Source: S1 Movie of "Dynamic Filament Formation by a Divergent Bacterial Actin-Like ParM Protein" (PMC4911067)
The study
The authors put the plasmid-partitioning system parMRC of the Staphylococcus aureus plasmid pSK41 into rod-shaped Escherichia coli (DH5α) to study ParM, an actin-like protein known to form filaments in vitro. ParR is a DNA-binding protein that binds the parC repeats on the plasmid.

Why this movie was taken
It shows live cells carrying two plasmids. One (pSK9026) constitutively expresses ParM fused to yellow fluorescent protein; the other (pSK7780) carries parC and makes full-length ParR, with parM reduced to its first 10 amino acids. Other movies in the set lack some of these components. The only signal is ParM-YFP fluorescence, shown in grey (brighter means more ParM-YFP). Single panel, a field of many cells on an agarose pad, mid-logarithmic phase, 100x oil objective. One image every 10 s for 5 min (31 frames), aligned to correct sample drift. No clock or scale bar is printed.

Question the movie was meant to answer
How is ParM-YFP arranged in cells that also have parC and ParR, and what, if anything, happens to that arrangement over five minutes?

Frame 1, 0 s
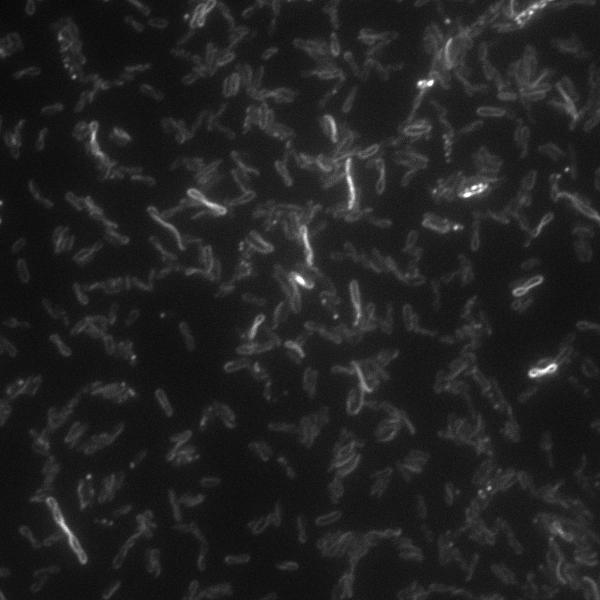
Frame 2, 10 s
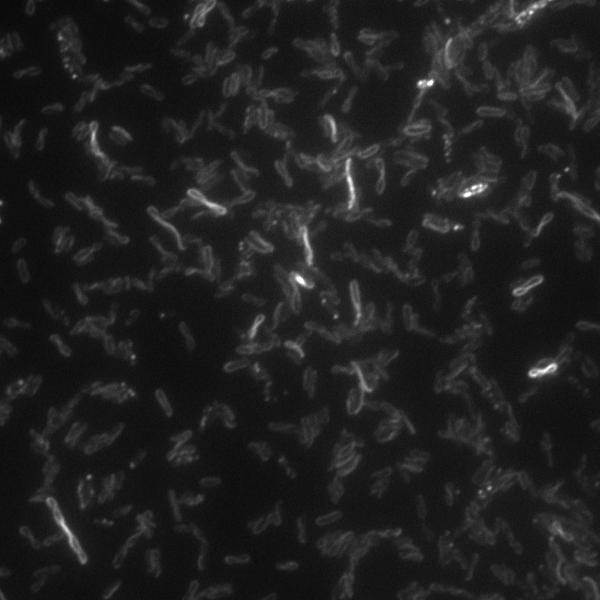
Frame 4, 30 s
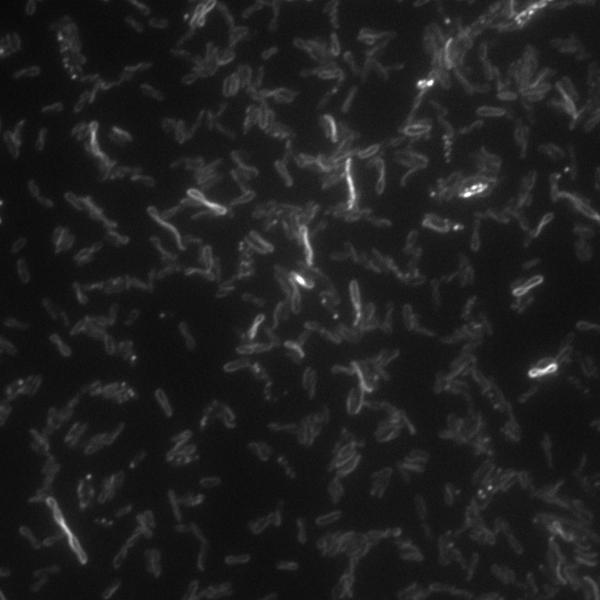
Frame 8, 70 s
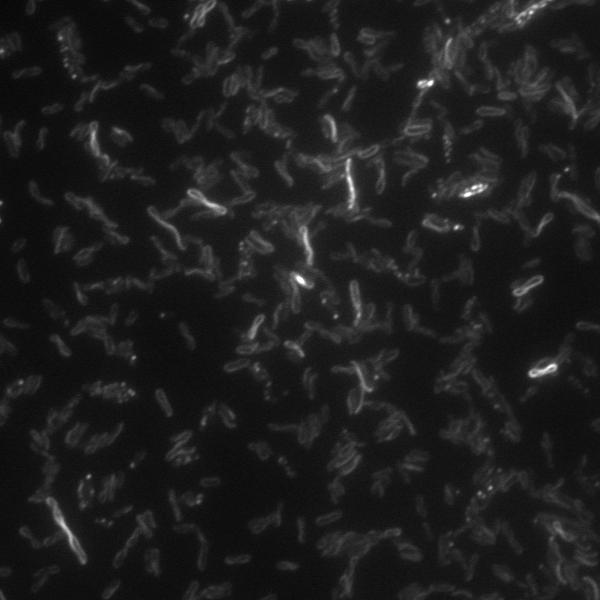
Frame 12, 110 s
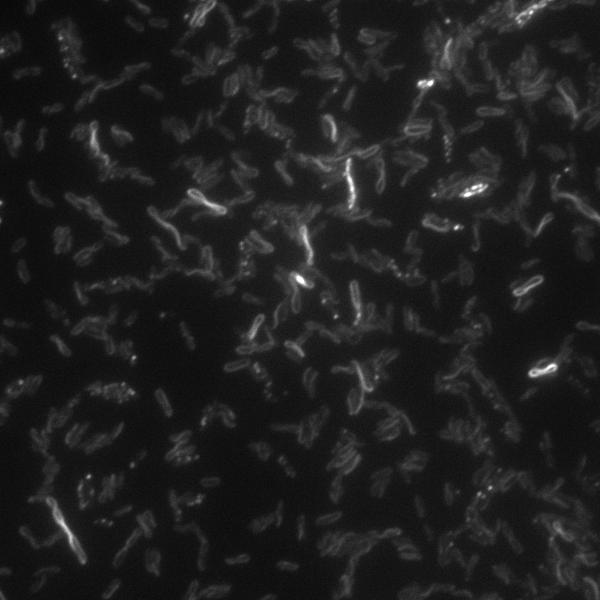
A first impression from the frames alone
Population drifts from smooth ParM-YFP rims to lasting foci, cell by cell. Frames: foci become distinct at different times (about 30 s beside the hook-shaped strand, over roughly the first 100 s in the right-hand chain, from 180 s in the striped cluster, from about 240 s in other dim cells). Once formed they mostly stay, and conversion back to a smooth rim is not obvious. Inference: such a one-way change is not a steady state. Either ParM-YFP is being nucleated or captured, perhaps on ParR-parC, or the cells are responding to light, the pad or falling ATP. Staggered starts suggest a threshold or rare nucleation step in each cell rather than a focus change shared by the field.

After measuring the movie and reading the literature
Some ParM outlines condense into lasting spots
In one movie, about eleven new bright spots of a filament-forming plasmid protein condensed from smooth outlines or strands in roughly ten bacteria or small groups, at different times, and mostly lasted until the film ended; why is unknown.

ParM is an actin-like protein that moves plasmids apart. In these E. coli, which also carry parC and ParR, ParM-YFP mostly outlines the cell in thin curved strands. The first reader thought the population drifts from outlines to lasting spots, cell by cell.

The change is real in a minority of cells; a population drift is not established. About eleven of the sixteen strongest gains are true new spots, in roughly ten cells or groups; the rest are strands that bent. The total is not firmly counted, between 140 objects and about 650 cells by area. Automatically, 21 spots appeared and 3 vanished after correcting for fading, and gains led at all nine settings. Against that, a count scaled to local brightness gave only 15 against 10, successive windows gave 9 against 2, and raw counts barely rose. Losses were not checked individually by eye.

Half-times run from 24 to 258 s. One cell shows the steps: its rim fills in around frames 19-21, then a spot condenses from frame 25, while total signal stays within 0.98-1.06 of the field and an adjacent cell keeps its rim. Another breaks into about five spots, and a strand draws into one bright dot. Across six measured regions total signal stays within about 11% of the field trend, so rearrangement of existing protein suffices. Drift is at most 0.3 pixel. Slight defocus cannot be fully excluded, since one oval cell blurred without making a spot.

It did not repeat. S8, also with parC and ParR, starts with many spots and is balanced or losing, 5 against 6 or 10 against 14. S2, S5 and S7 lean to loss. S6, lacking ParR, gains some dots, 20 against 9 at the loosest cut and equal at stricter ones. These strains start with straight bundles and few rims, so they cannot say whether ParR or parC is required.

The cause is untested. Cells were washed and mounted in PBS, and uncoupling turns MreB filaments into accumulations in another system, so energy loss or light damage is my leading inference at about 45%. Ordinary remodelling and capture on ParR-parC each stay near 20%; spots also form with ParM-YFP alone.

The paper describes active remodelling without catastrophic disassembly and does not report this conversion. Fewer exposures over the same time, fed pads, a membrane-potential dye, labelled parC and blind counts would decide.

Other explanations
1. Ordinary remodelling seen over a short window, about 22%. For: authors call the filaments dynamic; S8 balanced; relative cut 15 v 10; windowed 9 v 2. Against: 21 v 3 and no clear spot-to-rim reversal noticed, though losses were not reviewed one by one.
2. Nucleation or capture on ParR-parC, about 20%. For: both parC+ParR movies contain rims and spots. Against: no plasmid label; spots also occur with ParM-YFP alone (Fig 3A), without parC (S7) and a few new dots without ParR (S6).
3. Focus change or cell rotation, about 7%. For: slight sharpness loss, one oval cell blurring without a spot. Against: adjacent sharp rim, near-constant flux and peak nearly doubling in the best cell.
4. YFP-driven aggregation, about 4%: untested.
5. Fading or display scaling, about 2%: normalised out; the field loses ~12%.

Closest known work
Nearest: PMC3206058 (opened at passages): YFP-MreB filaments in Drosophila cells vanish 10-20 min after FCCP, leaving cytosolic accumulations. Same: actin-like filaments replaced by accumulations. Differs: deliberate energy loss, other protein and host. What remains new here is only the observed, staggered rim-to-spot condensation of pSK41 ParM-YFP in about 10 cells or groups of one movie.
PMC4911067 (source, opened): same cells, reports remodelling, not this conversion.
PMC11575346 (opened at passages): TisB-induced ATP depletion and IbpA-marked aggregate foci in E. coli; a different reporter, 60 min induction.
PMC5539076 (abstract only): AlpA/alpS control of AlpC filaments; no such conversion in the abstract.
PMC8406143 (abstract only): slow starvation-linked aggregation in E. coli.

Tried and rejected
Raw per-frame counts show little net rise and do not separate fading from loss; replaced by intensity-normalised gain/loss, symmetric in time. The relative-brightness cut (15 v 10) picks up dim noise but is kept as contrary evidence. About a third of automatic gains were rejected as moving strands. Not done: blind human counts, a matching gallery of losses, a gallery of S8 gains, a true cell count, S3 and S4, a comparison of total signal for every converting cell.

